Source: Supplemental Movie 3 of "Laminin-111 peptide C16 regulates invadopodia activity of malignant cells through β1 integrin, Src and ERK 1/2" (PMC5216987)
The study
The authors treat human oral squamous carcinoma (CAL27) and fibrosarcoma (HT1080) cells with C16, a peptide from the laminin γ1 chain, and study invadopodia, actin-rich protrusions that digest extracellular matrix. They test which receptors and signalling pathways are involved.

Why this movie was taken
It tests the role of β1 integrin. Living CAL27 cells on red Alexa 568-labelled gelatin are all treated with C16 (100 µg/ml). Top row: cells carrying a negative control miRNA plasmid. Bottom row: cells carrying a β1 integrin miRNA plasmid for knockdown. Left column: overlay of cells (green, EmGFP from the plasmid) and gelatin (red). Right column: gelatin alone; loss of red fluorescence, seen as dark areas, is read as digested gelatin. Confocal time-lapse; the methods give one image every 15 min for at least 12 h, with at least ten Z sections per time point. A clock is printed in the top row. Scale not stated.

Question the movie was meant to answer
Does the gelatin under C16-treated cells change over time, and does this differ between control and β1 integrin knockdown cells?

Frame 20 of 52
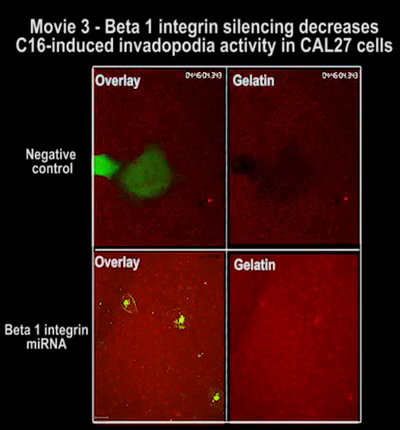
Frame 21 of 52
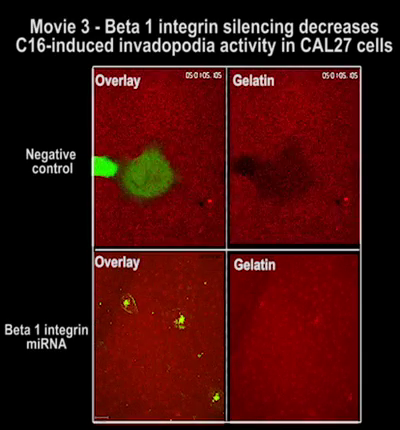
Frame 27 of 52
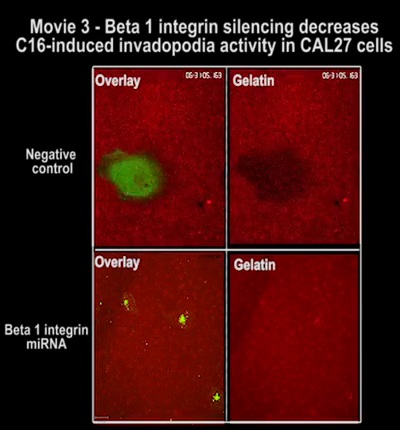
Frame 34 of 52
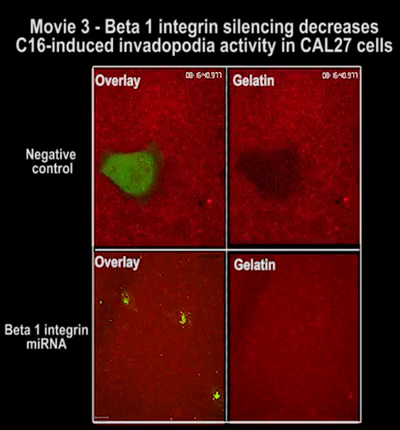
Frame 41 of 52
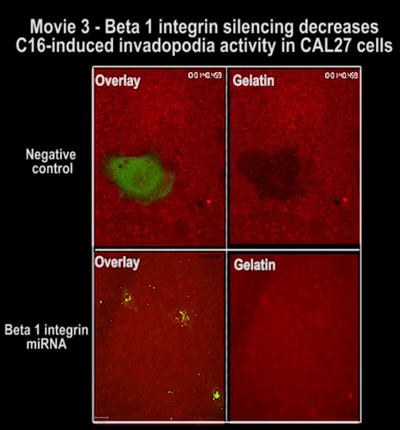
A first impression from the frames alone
Vacated gelatin recovers only partly, so the dim signal has a reversible and a lasting component. Seen: gelatin behind the retreating body brightens once EmGFP leaves but stays near 0.8 of the undisturbed level, as measured in the notes. Equally close ground that was never covered reads about 1.0. Inference: a cell-dependent part (masking, compression or displacement) sits on top of a lasting part, for which digestion is the simplest reading. This is the cleanest within-movie separation of the two. It implies that dark area measured under living cells overstates digestion.

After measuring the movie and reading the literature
Dark gelatin partly brightens after the cell leaves
When one control cell pulled back, the best-measured strip of darkened gelatin it left regained about 60% of its lost brightness in about 2.5 hours and was still slightly dim when the cell covered it again, so darkness under this living cell was not all permanent digestion; the cause is untested.

The deciding tests cannot be run here: removing the cell, blocking proteases, a membrane dye and the Z-stacks. What follows is one cell that withdrew twice.

In this assay, gelatin that goes dark under a cell is counted as digested, and digested gelatin should stay dark. The control cell in Movie 3 spreads right, draws back for about 2.5 hours, and returns.

The observation holds. The main vacated strip fell from 1.0 of its own starting level to 0.64 under the cell, rose to 0.87 by frame 37, and sank to 0.69 once covered again. Never-covered ground at the same distance read 1.00, and the same shape at 60 other positions gave 0.997 with a spread of 0.015. Ground that stayed covered remained near 0.6 and the far field hardly moved, so this is not refocusing, gain or drift. Across all departures, 15 of 15 strips brightened at the main green threshold, 16 of 17 at a lower and 11 of 16 at a higher one. One thin-edge strip dimmed instead.

The value of 0.8 was a point on a rising curve, not an end level. A curve stopping at 0.88 and one recovering fully with a time constant of about 3 hours fit equally well. Nearly all strips were still below 0.95 when last measured. So a reversible part is shown for this cell; a lasting part is plausible but not shown.

A second event agrees. When a very bright body left the starting patch, gelatin there jumped from 0.34 to 0.62 of the far field in one frame.

The other movies give weak support. Among ground bright before coverage and dark at departure, four small groups in Movie 5 brightened slightly or partly and stayed at 0.82-0.87, one 12-pixel group in Movie 4 recovered, and Movies 1 and 2 gave none. An earlier, looser comparison had suggested a clean contrast with lasting marks; the stricter test does not support that.

The cause is untested. Masking by a thick cell, gelatin pressed out of the displayed section, or a thin unlabelled edge could each do it. That the residue is digestion is also inference.

The paper treats dark area as digestion, plots a rising control curve (Fig. 4C), and does not discuss recovery in the passages read. Baseline-corrected gelatin analysis (PMC4103095) and cell-scale indentation (PMC9189428) are published, so this is a new case of a known caution. In this cell, dark area can overstate digestion; whether the ten cells of Fig. 4C are affected cannot be told.

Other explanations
1. Reversible part plus lasting digestion (first reader): about 50%. For: residual dimness in nearly all strips; in Movie 5 four bright-before groups stay at 0.82-0.87. Against: the main strip was still rising when re-covered and full recovery fits as well.
2. Fully reversible but slow relaxation of pressed or displaced gelatin: 20%. For: gradual rise at fixed distance. Against: plateau near 0.88 equally likely; no depth data.
3. Thin unlabelled lamella withdrawing slowly: 20% as main cause, 30% as contributor. For: dim fringe beyond green at f27. Against: green at background; never-covered edges lack the fringe. Needs a membrane dye.
4. Dye or fluorescent fragments diffusing back, or gelatin flowing in: about 7%. Crosslinking is not stated in the retrieved Methods.
5. Edge blur, focus, gain, drift or compression as main cause: about 3%. Distance-matched ground 0.95-1.01; covered ground and far field flat. Frame 20 is a one-frame dim glitch, not used in the fits or the f30-36 means.
6. Irreversible digestion alone: contradicted by the brightening in this cell.

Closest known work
Nearest: PMC4103095 (opened): live Alexa 568 gelatin under LifeAct-GFP cells, corrected for local border and 'pre-birth' intensity, with MMP inhibitor BB94. Same: brightness under a structure needs its own before and beside controls. Differs: single puncta; no recovery after departure in the passages read.
PMC9189428 (opened): monocytes press a broad cell-scale indentation into soft gels. Same: cell-wide non-digestive deformation. Differs: cell type, bead gels, no gelatin dimming in the passages read.
PMC6814785 (opened): invadopodia push collagen fibres; viscoelastic recoil after rupture, but dilated pores do not recoil. Differs: collagen fibres, not gelatin brightness.
Left as new: only the measured time course of partial brightening behind one retreating cell.

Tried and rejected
Edge blur, gain, focus, drift and chance patchiness do not explain the brightening. Rejected 0.8 as an end value. Withdrawn from my first draft: that lasting marks in Movies 1 and 5 contrast cleanly with Movie 3. That comparison did not require ground to be bright before coverage; with that required, Movie 1 gives 0 groups and its one dark group (0.82 to 0.81) was not shown bright at first, and Movie 5 shows small to partial brightening. A green threshold of 4 gave noise-driven coverage. The start patch was covered from frame 1, so only raw ratios are used. Six literature searches found no report of reversible gelatin dimming; weak evidence of absence.

